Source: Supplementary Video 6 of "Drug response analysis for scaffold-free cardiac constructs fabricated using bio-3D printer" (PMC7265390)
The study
The authors mix human iPSC-derived cardiomyocytes (50%), umbilical vein endothelial cells (25%) and dermal fibroblasts (25%) into spheroids, print these onto a needle array to make small tubular constructs without scaffold, and test whether the movement of the needle tips can serve as an indicator of contraction when drugs are given.

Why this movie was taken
It belongs to the test of doxorubicin, an antineoplastic drug used here as a model for cardiotoxicity, at 10 µM in the culture medium for up to 72 h. The tubular construct sits on the needle array and the tops of the needles are in view. It is filmed with a colour camera on a stereomicroscope, apparently without a fluorescent marker, so colours report no molecule. The movie appears to join clips from successive times; printed titles include "Before addition" and "72 hours after addition", and the supplement also lists 1 and 24 hours. The stated camera rate is 30 frames per s; playback speed is not stated. No scale bar is visible in the frames supplied.

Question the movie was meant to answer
Does doxorubicin treatment affect the beating rate or needle movement of the construct, and if so, how and when?

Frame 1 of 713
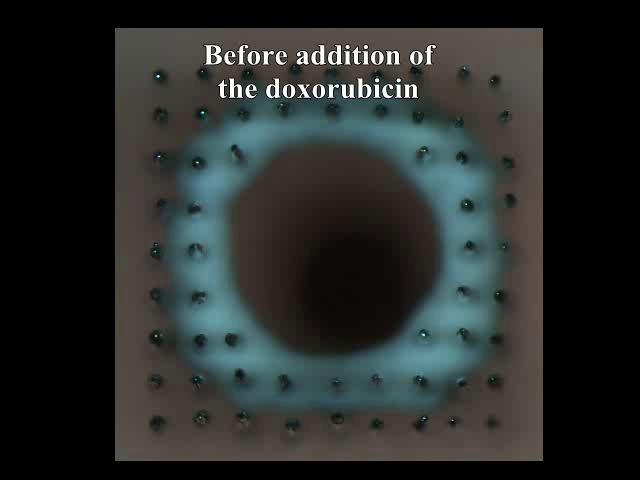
The construct is a small ring of living heart tissue, made when printed spheroids of iPSC-derived cardiomyocytes, endothelial cells and fibroblasts fuse on a needle array. In such tissue, cardiomyocytes normally fire spontaneously; the action potential spreads through gap junctions, calcium enters and is released from the sarcoplasmic reticulum, and sarcomeres shorten. Fibroblasts and their matrix probably bind the wall together and pass this force to the needles, which bend and spring back, so their tips report beat rate and relative contraction strength.

Doxorubicin intercalates into DNA and poisons topoisomerase II; in other cardiomyocyte studies it also damages mitochondria, raises oxidative stress and disturbs calcium handling. Those injuries take hours to days to build, hence the 72 h follow-up, which asks whether rhythm, force or both fail.

Here, before the drug, the tissue forms a closed wall around an open lumen, with no gap that would interrupt conduction or force. The wall lies below the focal plane, so its blur hides spheroid borders and cell condition. The sharp needle tips emerge along the wall, while the outermost ones stand mostly outside it and may serve as less-loaded references. A single frame cannot show whether the tissue is beating; tip movement in later frames must provide the baseline.

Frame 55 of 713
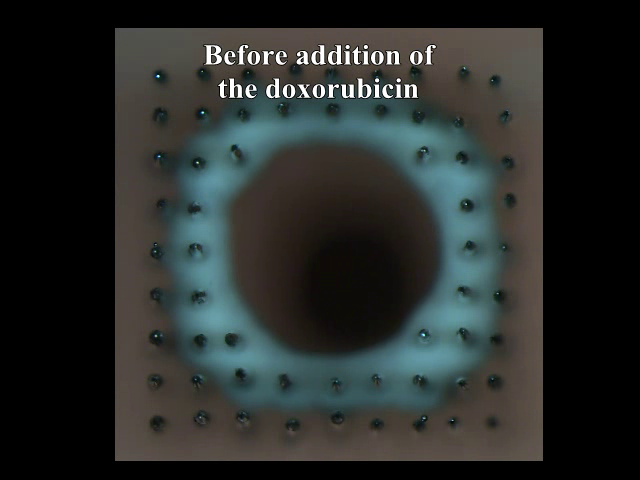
The construct rests in diastole through nearly all of this untreated interval. The lumen edge keeps its contour and the tips in the wall hold level with the outermost needles for about 1.8 s, with no twitch beginning or relaxing in between. In the last view the tips have just started to lean inward, by about a fifth of the movement that would be expected of a small twitch, so a beat may be starting.

Playback appears to be real time: in a companion movie of a construct paced at 1 Hz, beats fall about 30 frames apart. A rest of this length is therefore physiological, with cytosolic calcium presumably low, cross-bridges largely detached and the pacemaking cells drifting slowly toward threshold.

The needles probably keep any twitch small: they resist the wall, so much of the sarcomere shortening would be spent as tension, with only slight bending at the tips. The steady wall also argues against slow compaction or tissue loss on this timescale, so drift should not hide later beats. Neither baseline rate nor amplitude can yet be set.

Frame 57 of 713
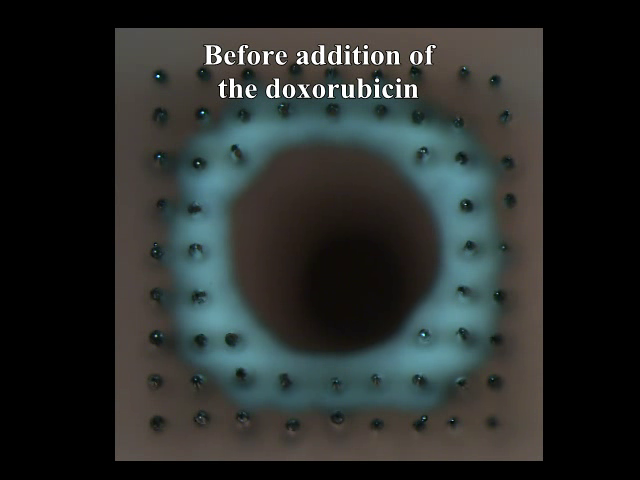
The construct is contracting. Within two frames, about 0.07 s, the lumen edge draws inward around its whole circumference and tips in all four walls lean toward the lumen, while the outermost tips hold nearly still. Opposed movement on opposite sides cannot come from stage drift or a camera shift; it fits a ring shortening around its circumference.

The speed is far too great for compaction or remodelling and suits the rising phase of a cardiomyocyte twitch. Underneath, an action potential has presumably spread through gap junctions, triggered calcium release from the sarcoplasmic reticulum and started the sarcomeres shortening; with all walls moving in the same two frames, the ring is probably well coupled electrically. The shift is small, with the most mobile tips moving about 2% of the needle spacing and the lumen edge by a comparable amount, as expected if stiff needles restrain the wall. The corner tips move most and several mid-wall tips hardly at all, perhaps because tension running along two walls adds up at a corner. A recoil would confirm the twitch; rate needs a second one.

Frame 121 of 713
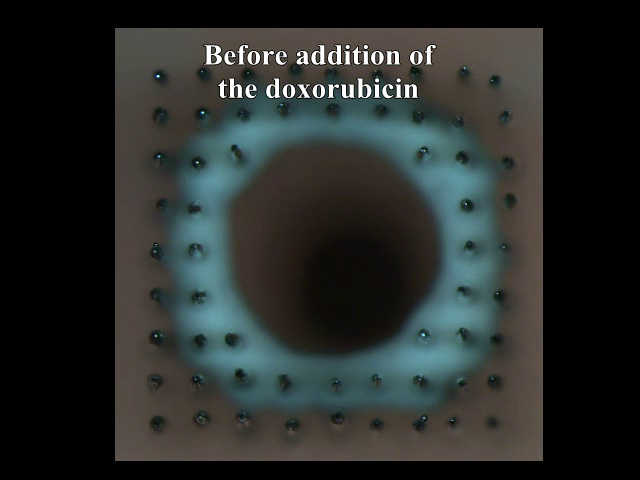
The construct has completed its first beat and rested again. The inward movement peaked about 0.25 s after it began, when the most mobile tips had moved nearly 4% of the needle spacing; it was half reversed about 0.2 s later and about nine-tenths reversed some 0.7 s after onset. Lumen edge and tips in all four walls swung back outward together, while the outermost tips stayed put.

This fast rise and slower, tailing recoil is the shape of a cardiac twitch. During relaxation, SERCA presumably pumps calcium back into the sarcoplasmic reticulum while the sodium–calcium exchanger removes some from the cell; cross-bridges then detach, and the bent needles and elastic wall restore the resting shape.

The construct then rested until the end of the interval, more than a second, with no second beat. So the pause is real rest, and the beat interval is at least about 2.2 s, but only the next onset can set the rate.

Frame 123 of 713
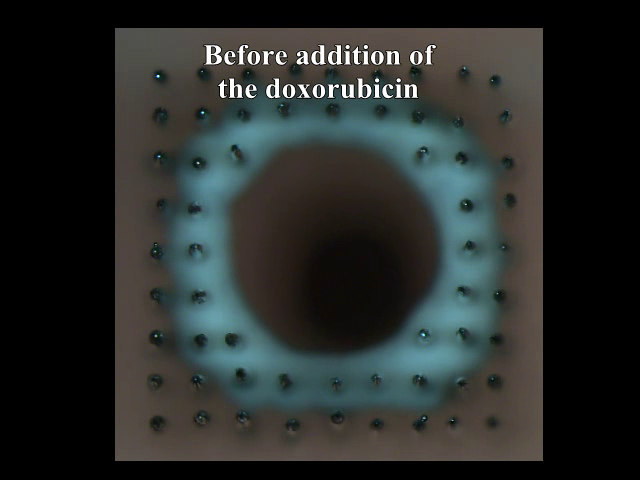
The construct has started a second beat. In two frames the lumen edge draws inward around the ring again and tips in all four walls lean toward the lumen, while the outermost needles hold still. The same tips move in the same directions as in the first beat, so the contraction pattern repeats: electrically coupled cardiomyocytes around the whole wall are recruited within about 0.07 s.

The repeat probably reflects spontaneous pacemaking: after relaxation, some cells drift back to threshold and trigger the rest through gap junctions. The two onsets lie about 67 frames apart, or 2.2 s, with uninterrupted rest between, giving about 27 beats per minute before doxorubicin. It still rests on one interval, so beat-to-beat variation is unknown. In a companion movie, another construct beat about 21 times per minute at 27 °C and 41 at 37 °C, so a rate like this one could reflect a recording made below body temperature as much as the cells themselves.

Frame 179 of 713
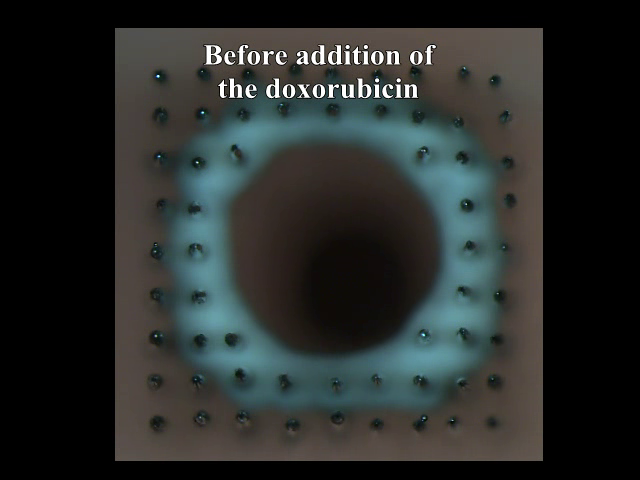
The construct has finished its second beat and returned to rest. Inward movement peaked about 0.2 s after onset at roughly nine-tenths of the first beat's size, was half reversed about 0.3 s after that, and had almost gone 0.7 s after onset. The recoil ran through all four walls and the lumen edge, while the outermost needles stayed put; no further inward movement followed.

Two beats of nearly equal size, shape and pattern give a usable baseline for force as well as rate. The long pause probably reflects diastole: cytosolic calcium is low, cross-bridges are largely detached, and pacemaking cells drift slowly back toward threshold. The bent needles and stretched matrix supply the restoring force, and the wall shows no tearing or lasting narrowing.

The pause fits the provisional rate of about 27 beats per minute. With onsets about 67 frames apart, the next beat would be due near frame 188, so rest here is expected.

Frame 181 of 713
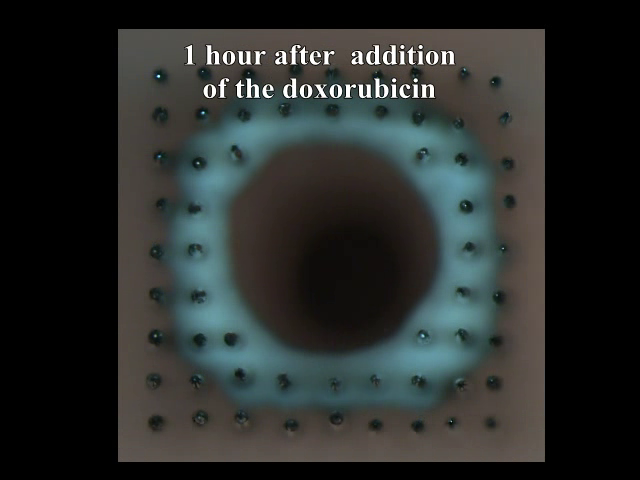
The construct has now had an hour of doxorubicin and still forms an intact ring, and this first view probably catches it in the middle of a beat. Apart from a small shift of the whole scene at the cut, the tips in the wall sit inward of their untreated resting places relative to the outermost needles, by roughly half the size of an untreated beat and in the same directions. A single view cannot say whether it is tightening or relaxing, or exclude a small lasting narrowing.

Underneath, the drug has probably entered at least the outer cells and begun binding DNA and trapping topoisomerase II. In isolated mouse cardiomyocytes, 10 µM doxorubicin leaks calcium from the sarcoplasmic reticulum and lowers calcium transients within 15 min (PMC12721290), whereas loss of sarcomeres, mitochondria and cells generally takes longer. Preserved shape is thus expected and says little about calcium handling; the size and shape of the beats in this clip will be the test.

The untreated clip ended before the beat predicted near frame 188, so timing restarts here.

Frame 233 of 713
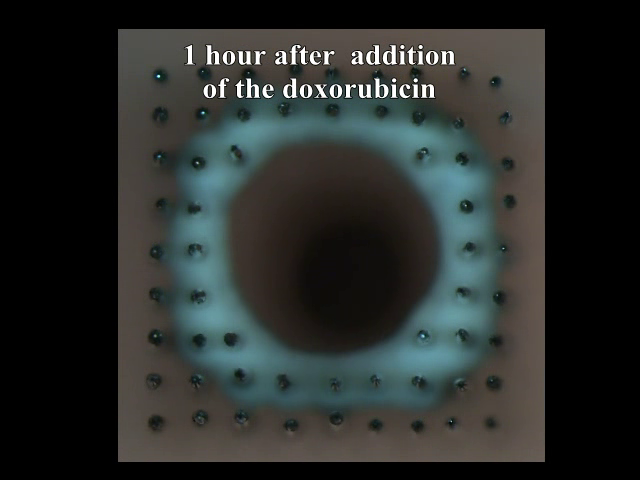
The construct relaxes from a beat and then rests, one hour into doxorubicin. In the first 0.3 s the tips in the wall and the lumen edge move outward in all four walls and settle, confirming that the clip opened during the recoil of a contraction rather than in a lasting narrowing. The cardiomyocytes are therefore still firing and still relaxing fully: SERCA and the sodium–calcium exchanger are probably clearing calcium well enough for cross-bridges to detach.

For the next 1.4 s the ring holds its resting shape, with tips level against the outermost needles, until the very last view, where a slight inward lean suggests that another beat may be starting. That pause reads as diastole, with pacemaking cells drifting toward threshold.

The full return to rest argues against a contracture: severe calcium overload or ATP loss could lock cross-bridges and hold the ring narrowed, and no narrowing remains. Rate and peak force need the next complete beat.

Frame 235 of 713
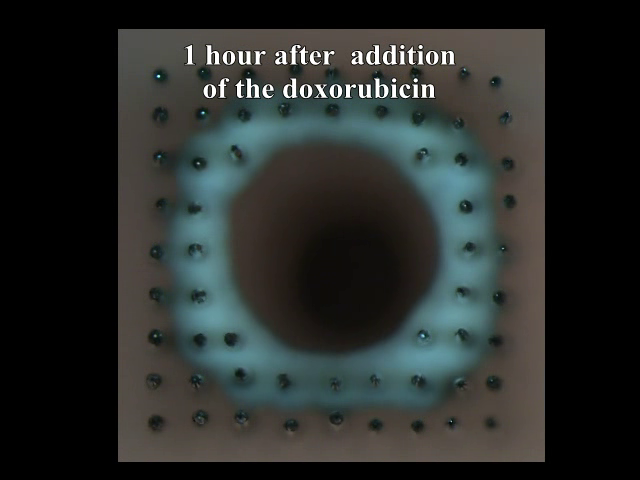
The construct begins a full-looking beat one hour into doxorubicin. Within two frames, tips in all four walls lean toward the lumen and the lumen edge draws in around the ring, while the outermost needles hold still. The pattern is the same as in the untreated beats, and most of an untreated-size movement has already been made.

The wall is recruited within about 0.07 s, so gap-junction coupling and rapid sarcoplasmic calcium release are probably still working. Early doxorubicin effects on ryanodine receptors could still be altering force or relaxation, but this rising phase cannot show peak shortening or recoil. The preceding stillness was diastole between two beats, since the clip opened on the recoil of an earlier one. That earlier beat's onset fell before the clip began, so the interval between them can be set only when this beat relaxes to the same point.

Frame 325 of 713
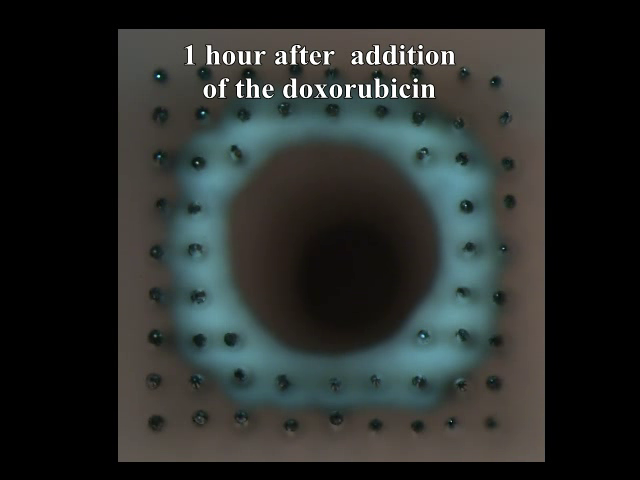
The construct completes one beat and makes another, so an hour of doxorubicin has changed its beating little. The first peaked soon after the interval began and had relaxed within about 0.7 s of its onset; the second began near frame 294, peaked near 301 and had relaxed by about 315. In both, tips in all four walls swung inward and back while the outermost needles held still.

The onsets lie about 62 frames, 2.1 s, apart, and the recoil that opened this clip precedes the first beat's recoil by about the same interval, giving a regular 29 beats per minute against about 27 before the drug, a difference too small to assign to doxorubicin. Both movements are within about 5% of the first untreated beat, and the twitch is no wider than before. Tip movement therefore shows no loss of shortening or slowing of relaxation: any early leak of sarcoplasmic calcium, as reported in mouse cells, has not measurably reduced force here. SERCA and the sodium–calcium exchanger probably still clear calcium well, and the full recoil argues against contracture.

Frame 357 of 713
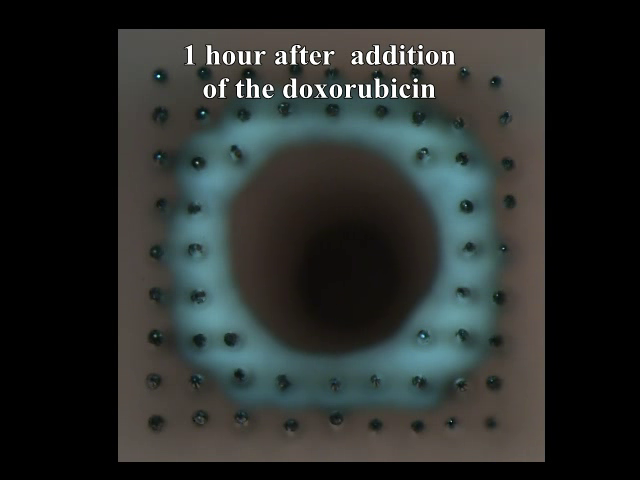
The construct rests through this stretch of about 1.1 s, one hour into doxorubicin. The tips in the wall stay level with the still outermost needles and the lumen edge keeps its contour, with no small or partial twitch between the full ones.

The cardiomyocytes are therefore probably in diastole, with cytosolic calcium low and pacemaking cells drifting toward threshold. The steady resting width adds to the case against contracture, and there is no flurry of rapid or disorganised beats, as spontaneous calcium release might cause. Any calcium leak induced by the drug is thus not enough, at this stage, to trigger visible extra contractions.

The pause is what the rhythm of this clip predicts. With onsets about 62 frames apart, the next beat would be due near frame 357, at the very end of the interval.

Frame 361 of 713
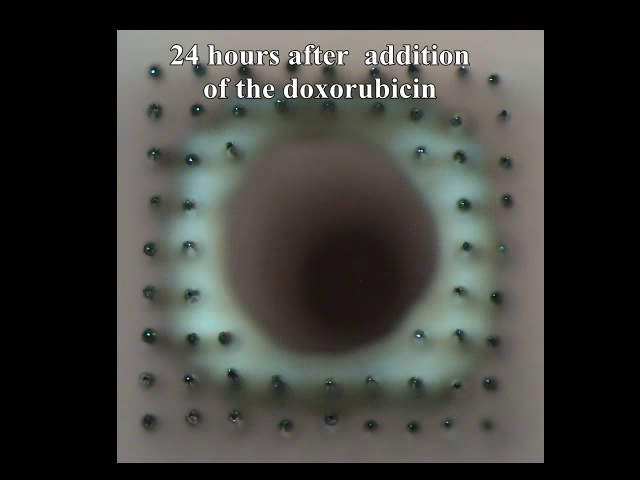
The construct has now spent a day in doxorubicin and still forms a closed ring around an open lumen. Lumen width is almost unchanged between the side walls, and tips in the wall are offset much like the outermost ones, so the large shift at the cut is reframing, not contraction. The wall has neither contracted into a lasting narrowing nor visibly torn.

Underneath, injury has probably moved beyond early redox effects. In rat cardiomyocytes, a day at 1 µM breaks down titin and disorganises sarcomeres (PMC3332030), and DNA breaks through topoisomerase IIβ, p53 signalling and mitochondrial injury are known from other work. The matrix and needles could hold the ring's shape even if many cells were failing, so intact form does not show viability. The wall looks paler at the sides and darker along two others, but the lighting also changed, so this cannot be read as cell loss.

The one-hour clip ended just as its next beat was due, with at most a trace of inward movement. Beating at 24 h is untested so far.

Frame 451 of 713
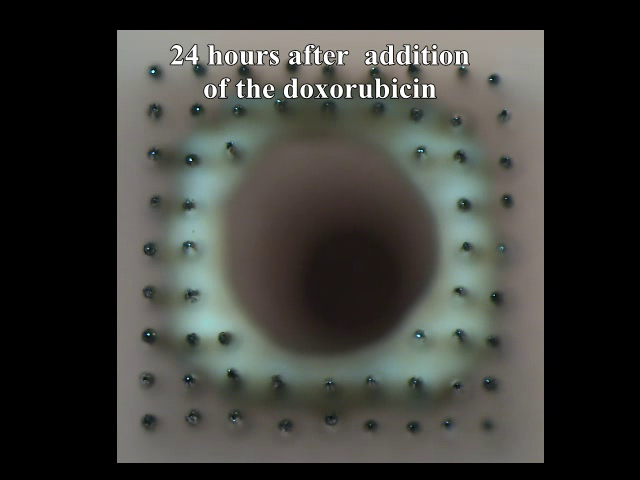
The construct still beats after a day in doxorubicin, but weakly. Twice in this stretch the tips in all four walls lean inward and recoil while the outermost needles hold still, starting near frames 396 and 436 and peaking near 401 and 441; the opening views also show a small outward settling that fits the tail of an earlier beat. Tip movement is only about 15% of the untreated size, small enough to overlook by eye, yet the same tips move in the same directions as before.

All four walls have weakened together, so excitation probably still spreads around the ring and force has fallen broadly rather than in one failed patch. Less releasable calcium, lost ATP or damaged sarcomeres could each do this; a stiffened wall would also reduce movement.

The onsets lie about 40 frames, 1.35 s, apart, or about 45 beats per minute, faster than before the drug or at 1 h. In other iPSC-cardiomyocyte work, doxorubicin lowered beating amplitude while raising beating rate (PMC7956936). A warmer recording could also quicken the rhythm: another construct in this study beat about twice as fast at 37 °C as at 27 °C.

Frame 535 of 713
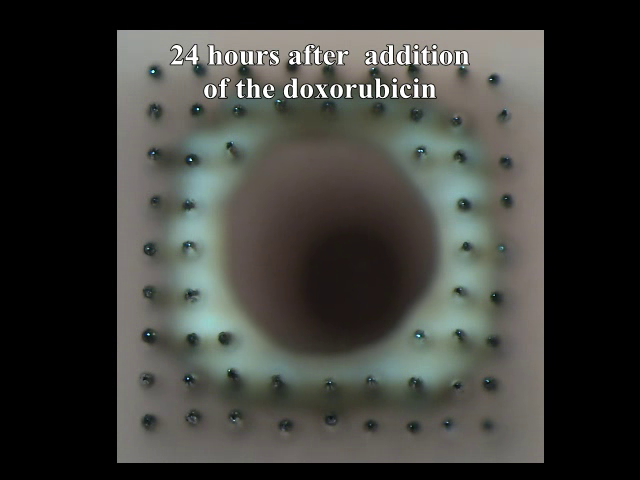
The construct makes two more weak beats at 24 h in doxorubicin, beginning near frames 478 and 518 and peaking near 483 and 523; the last is still relaxing as the clip ends. Tips in all four walls lean inward and recoil against the still outermost needles, again with only about 15–17% of the untreated movement.

Four beats now lie 40 to 42 frames apart, a regular 44 or so per minute against 27 before the drug. Pacemaking and conduction have therefore survived a day of exposure while shortening has collapsed. Cells probably still fire action potentials but pull weakly, because less calcium is released, ATP is short or sarcomeres are damaged; the movie reports none of these.

The faster rhythm alone would not explain the weakness. In the isoproterenol movie, a construct beat more than twice as fast with tip movement nearly unchanged, although that drug also strengthens contraction. Conversely, blebbistatin, a myosin inhibitor, roughly halved tip movement with little change in rate, which shows that force can be lost while pacing continues. The wall stays open between beats, arguing against contracture.

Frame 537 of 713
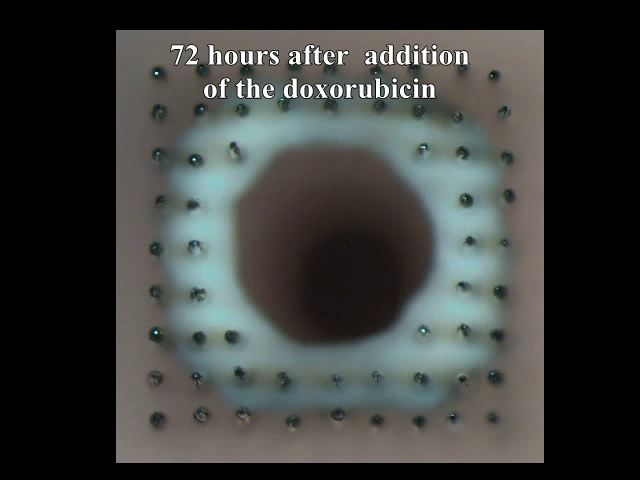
The construct has reached 72 h in doxorubicin as a closed ring, but its wall now looks thicker and more opaque. Measured against the needle grid, the lumen is slightly narrower and its outline straighter and more angular, while the outer border reaches a little farther out. Tips in the wall keep nearly the same spacing from the outermost needles, so this is a change between clips, not a twitch or strong contracture.

Swelling of injured cells, loosening of the wall, or fibroblast and matrix remodelling could thicken it, and dying cells can make tissue more opaque. Lighting and focus also changed, however, and the tissue may sit higher on the needles, so neither swelling nor cell death is established.

After three days, DNA damage and mitochondrial failure have probably reached many cardiomyocytes, while matrix could still hold the ring together. The 24 h clip ended during the relaxation of a weak but regular beat; whether any beating remains at 72 h needs later frames.

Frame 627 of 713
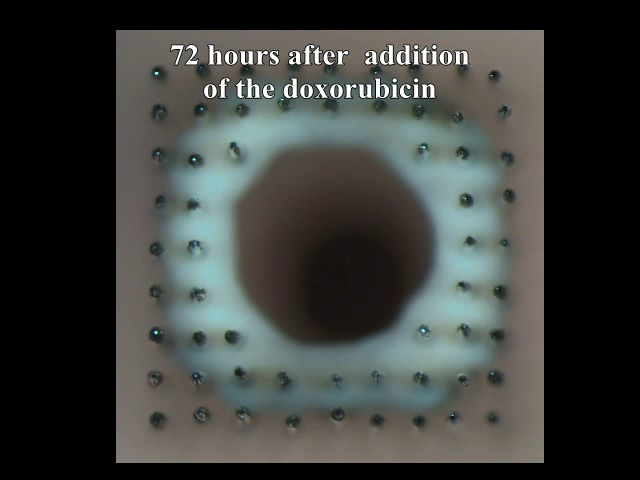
The construct shows no beat over this stretch at 72 h in doxorubicin. The tips in the wall and the straight lumen edges keep their places for about 3 s, long enough for one beat at the untreated spacing and two at the 24 h spacing. Even twitches as weak as those at 24 h would have stood out, so the tissue has fallen from weak regular beating to no detectable contraction; only movement of a few hundredths of the untreated size could be hidden.

The slightly narrower lumen also holds steady, which confirms that it is not the peak of a twitch. A weak sustained contracture cannot be excluded, but swelling or matrix remodelling would look the same.

Underneath, surviving cardiomyocytes may have lost too much ATP, releasable calcium or sarcomere structure to bend the needles, or pacemaking and conduction may now have failed too. Stillness cannot distinguish weak or silent cells from dead ones, and without an untreated 72 h construct, ageing on the needles could contribute.

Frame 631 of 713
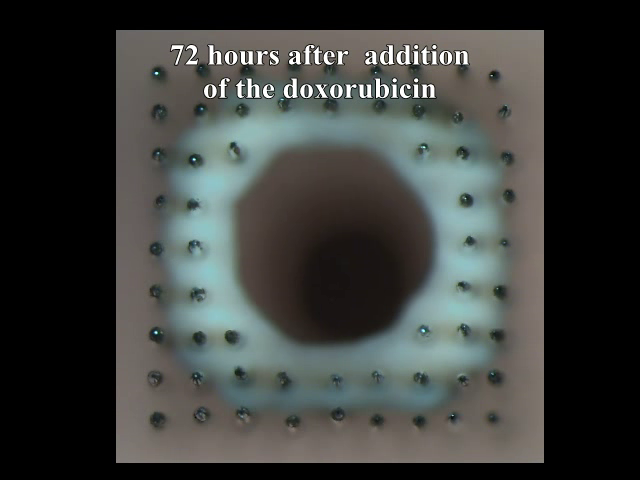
The construct stays at rest at 72 h in doxorubicin. Over about 0.13 s, the lumen edge and the tips in the wall hold their places against the outermost needles. Before the drug and at 1 h, a beat moved tips within two frames, and even the weak beats at 24 h rose within about four, so neither kind of twitch began here.

This window is far shorter than one beat interval at any earlier time, so it adds little on rate, and even healthy tissue would spend most such moments in diastole. It fits the quiet already seen in this clip without deciding whether the cardiomyocytes no longer fire, or still fire but release too little calcium or have too few intact sarcomeres to bend the needles. A calcium or voltage dye would separate these.

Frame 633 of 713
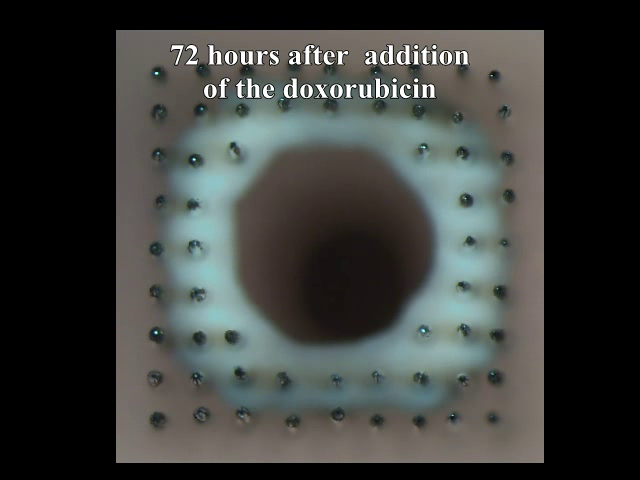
The construct remains at rest at 72 h in doxorubicin. The whole view dims very slightly over these two frames, but bare background dims as much as tissue, so this is lighting rather than contraction. The tips in all four walls and the lumen edge hold their places against the outermost needles, so the ring is neither starting a twitch nor recoiling from one.

With the previous views, this rest covers about 0.2 s. A beat like those before the drug or at 1 h, which moved tips within about 0.07 s, would have shown had it begun here. That is still less than a tenth of the untreated beat interval, so on its own it is compatible with ordinary diastole and barely adds to the case for arrest. Whether the cardiomyocytes are silent, too weak to bend the needles or dead stays open.

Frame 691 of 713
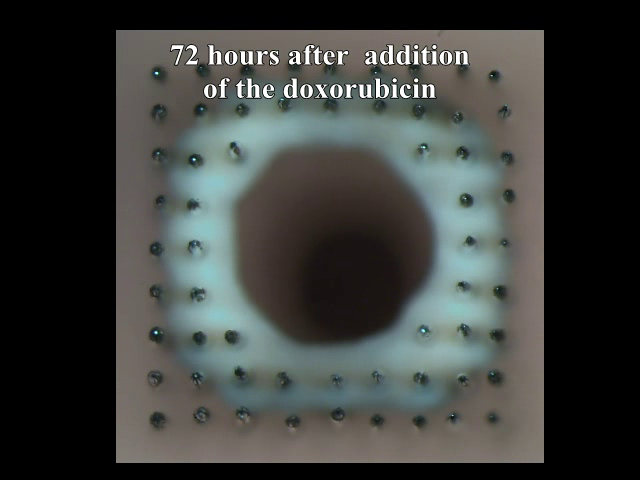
The construct stays at rest for about another 1.9 s, so no beat has occurred in 5.1 s at 72 h in doxorubicin beyond the detection limit. Tips in all four walls and the lumen edge hold their places against the outermost needles throughout.

That span has room for two beats at the untreated interval and three or four at the 24 h interval. The sequence is now graded: full beats before the drug and at 1 h, weak but faster beats at 24 h, and none detectable at 72 h. Such a course suits accumulating mitochondrial, calcium-handling and sarcomere injury better than an immediate channel block. In iPSC-cardiomyocytes followed for up to 72 h, doxorubicin likewise broke down sarcomeres and impaired calcium handling (PMC10656302). Very slow pacemaking, electrical firing with twitches too weak to bend needles, or cell death remain possible, and tip positions cannot separate them.

